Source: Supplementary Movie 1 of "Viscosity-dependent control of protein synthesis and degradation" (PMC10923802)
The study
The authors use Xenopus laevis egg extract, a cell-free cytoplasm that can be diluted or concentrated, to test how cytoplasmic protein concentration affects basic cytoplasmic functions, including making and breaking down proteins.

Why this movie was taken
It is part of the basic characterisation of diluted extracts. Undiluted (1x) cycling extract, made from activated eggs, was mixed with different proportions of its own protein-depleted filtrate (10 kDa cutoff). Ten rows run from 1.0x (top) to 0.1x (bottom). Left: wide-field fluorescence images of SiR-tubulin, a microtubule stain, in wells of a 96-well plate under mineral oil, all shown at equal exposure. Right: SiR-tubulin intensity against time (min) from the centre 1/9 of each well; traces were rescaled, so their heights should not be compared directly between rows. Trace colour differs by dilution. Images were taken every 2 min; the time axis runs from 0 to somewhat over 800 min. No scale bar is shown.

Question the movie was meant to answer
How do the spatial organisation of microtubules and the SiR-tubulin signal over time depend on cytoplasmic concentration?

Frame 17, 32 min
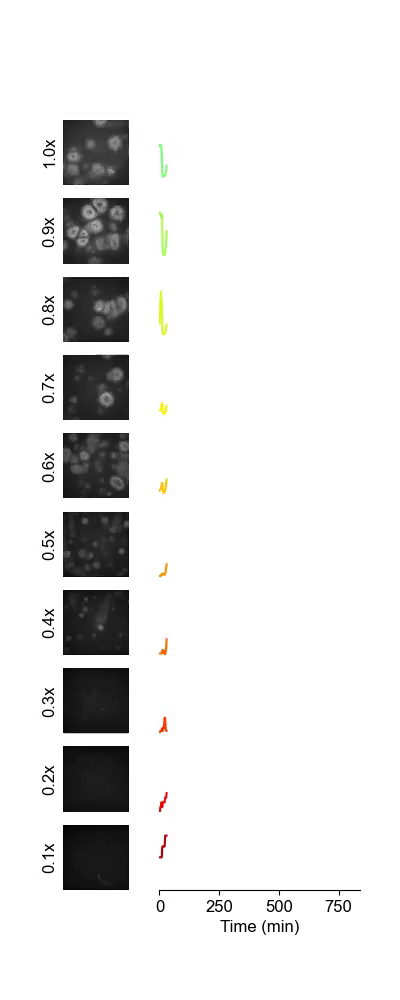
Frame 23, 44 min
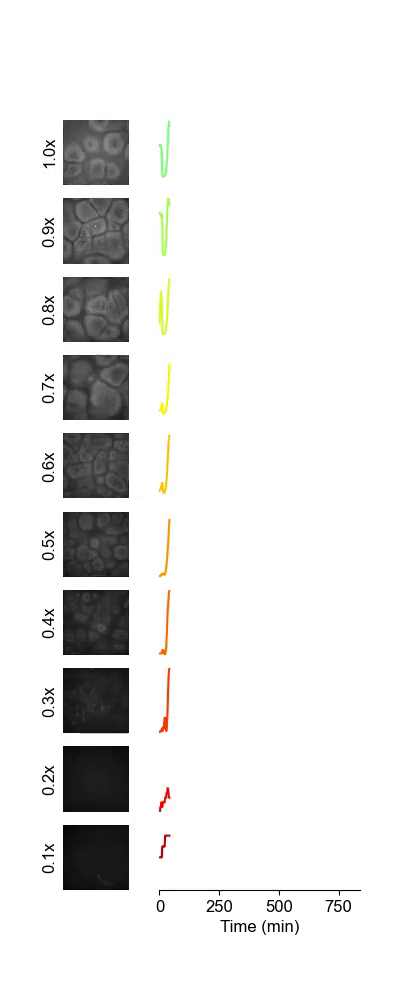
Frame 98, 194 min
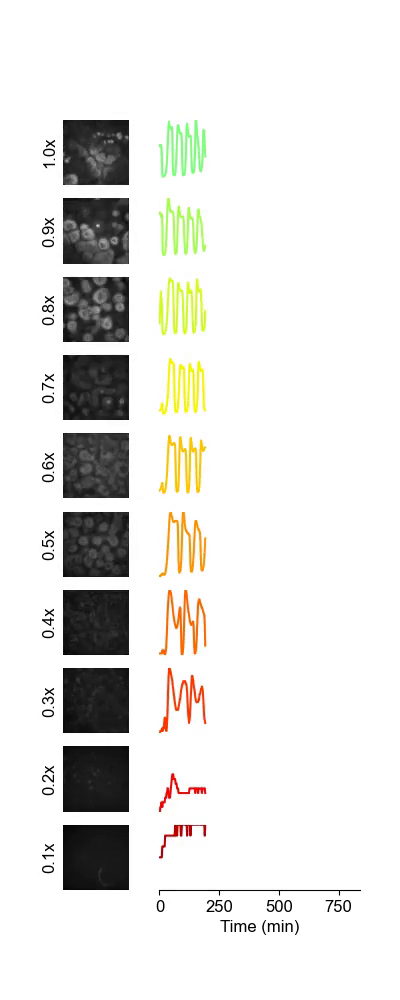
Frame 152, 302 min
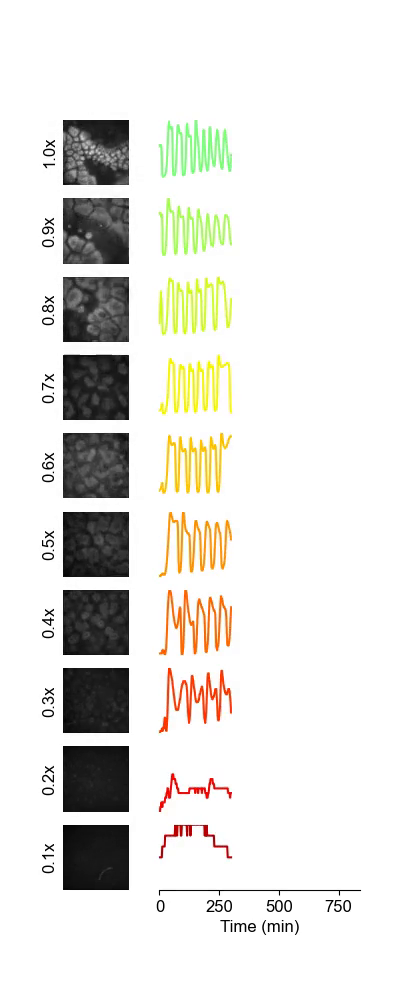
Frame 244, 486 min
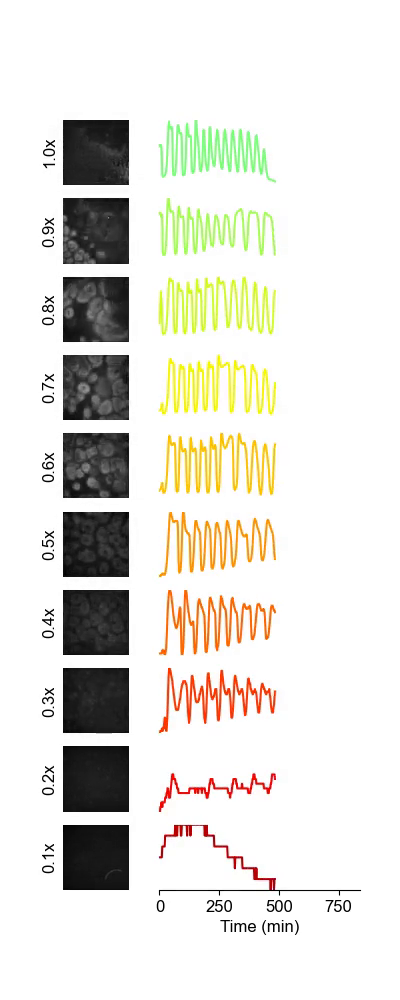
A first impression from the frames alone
The first silent front at 1.0x advances, then nearly stalls for about 200 min beside cytoplasm that keeps cycling. In the kymograph the dark zone spreads inward over roughly 150 to 230 min, taking about a third of the sampled line. Its boundary then stays nearly level until about 430 to 440 min, while neighbouring cytoplasm completes several more cycles. Only then does a fast final sweep finish the well. A self-propagating apoptotic trigger wave would be expected to keep moving at steady speed, so a pinned boundary needs another cause. Candidates are a local physical condition (oil edge, drying, sediment), a barrier, or cytoplasm that resists the signal while it cycles. The early silent zone and the final sweep may be two different kinds of failure.

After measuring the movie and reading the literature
Dark edge in egg extract nearly stalls
In one well of undiluted frog-egg extract, a dark zone spread in from one side and then almost stopped for over three hours beside cytoplasm that kept cycling; the cytoplasm next to it was drifting away while the zone grew, so the living material may have partly pulled back, but the cause is untested.

The observation is real, in 1 of 7 dying wells measured. In the 1.0x well a silent zone enters from the upper right at about 150 min. Its edge moves at 8-9 um/min until about 206 min, slows to 3, then creeps at about 1 um/min from 240 to 430 min while tissue beside it cycles (scale from Fig. 1d). A separate sweep then crosses from the lower left at 22-31 um/min, near the published apoptotic speed of 27.5, when the source figure marks apoptosis. The reader's suggestion of two different events is supported by speed and origin; neither cause was tested. An apoptotic wave that simply stalled is unlikely, because even the early edge is about three times too slow.

What holds the edge is open. Brightfield, beads, caspase and dynein or caspase inhibitors are the needed tests and none exists here. The best available clue is motion. Fine pattern matching finds tissue near the edge drifting away from the dark zone in 5 of 5 overlapping patches in each of three cycles of advance, at 3-5 um/min, and hardly at all (under about 1.5 um/min on average) in the five later windows. Specks in the dark zone moved towards the edge in 4 of 4 tracks, two of them clean. That fits cytoplasm contracting away until it balances.

Several measurements go against it or weaken it. Drift accounts for only a third to a half of the edge speed, so signal is also being lost locally. Two of three windows before the zone appeared show motion of similar size, one erratic. An earlier, coarser run disagreed in individual cycles. I first took the brightening of the dark zone at death, and one reversing speck, as elastic recoil. A check across wells does not support that: brightening after silence occurs in 1-73% of pixels in six other wells, and after death 7 of 7 features in this well drift left, including distant ones. Bulk flow or a thinning layer explains this as well. I therefore put contraction at 0.45, passive thinning or flow at 0.23 and local damage at 0.20.

The source text, Fig. 1 and the Supplementary Information do not describe the zone. The nearest known work is dynein-driven contraction of taxol-stabilised microtubule networks in Xenopus extract; cytochalasin B was present here too, but a microtubule motor is inference. What is left as new is a possible slow retreat in cycling, taxol-free extract, seen once.

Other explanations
1. Local damage or an inhibitor spreading from one side (0.20). For: deceleration; signal lost faster than tissue drifts. Against: does not predict drift and speck convergence. May act together with contraction.
2. Passive thinning, dewetting, oil intrusion or bulk flow of the 5 uL layer (0.23). For: dim zone; common flow and brightening after death in several wells; pre-front motion. Against: drift largely stops while the edge is pinned. Not excluded without brightfield.
3. Stalled apoptotic trigger wave (0.10). For: zone never resumes cycling. Against: early speed is about one third of the published 27.5 um/min, then falls tenfold; published waves do not slow; the final sweep starts elsewhere.
4. Display, focus or codec artefact (0.02). Against: three thresholds agree and adjacent pixels cycle.

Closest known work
PMC4764591 (opened), the nearest: taxol-stabilised microtubule networks in Xenopus extract with actin removed contract by dynein, slowing to a constant final density. Same: a decelerating edge and densification, no actin needed. Differs: taxol, minimal geometry, no cycling. Left as new: a possible similar retreat over hours in cycling, taxol-free extract, in 1 well and untested.
PMC11237086 (opened): apoptotic waves at 27.5 um/min that do not slow; explains the final sweep, not the pinned edge.
PMC7759381 (opened): asters and cytoplasm move together as a gel; smaller scale.
PMC7755385, PMC12979205 (abstracts only): mitotic wave origins; partitioning instability; neither abstract mentions such an edge.

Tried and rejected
Recoil at death as proof of tension: withdrawn, since post-death brightening occurs in 1-73% of pixels in other wells and motion is a common leftward flow. Dense optical flow: follows mitotic waves. Coarse 1/3 px matching: replaced by a check. Apparent 1-2 px/frame motion by eye: sequential brightening. Compartment counts: too noisy. Spot chain at column 57-60 that jumped into live tissue: later part discarded. Cycling-range silent map: misfires in low-contrast wells.

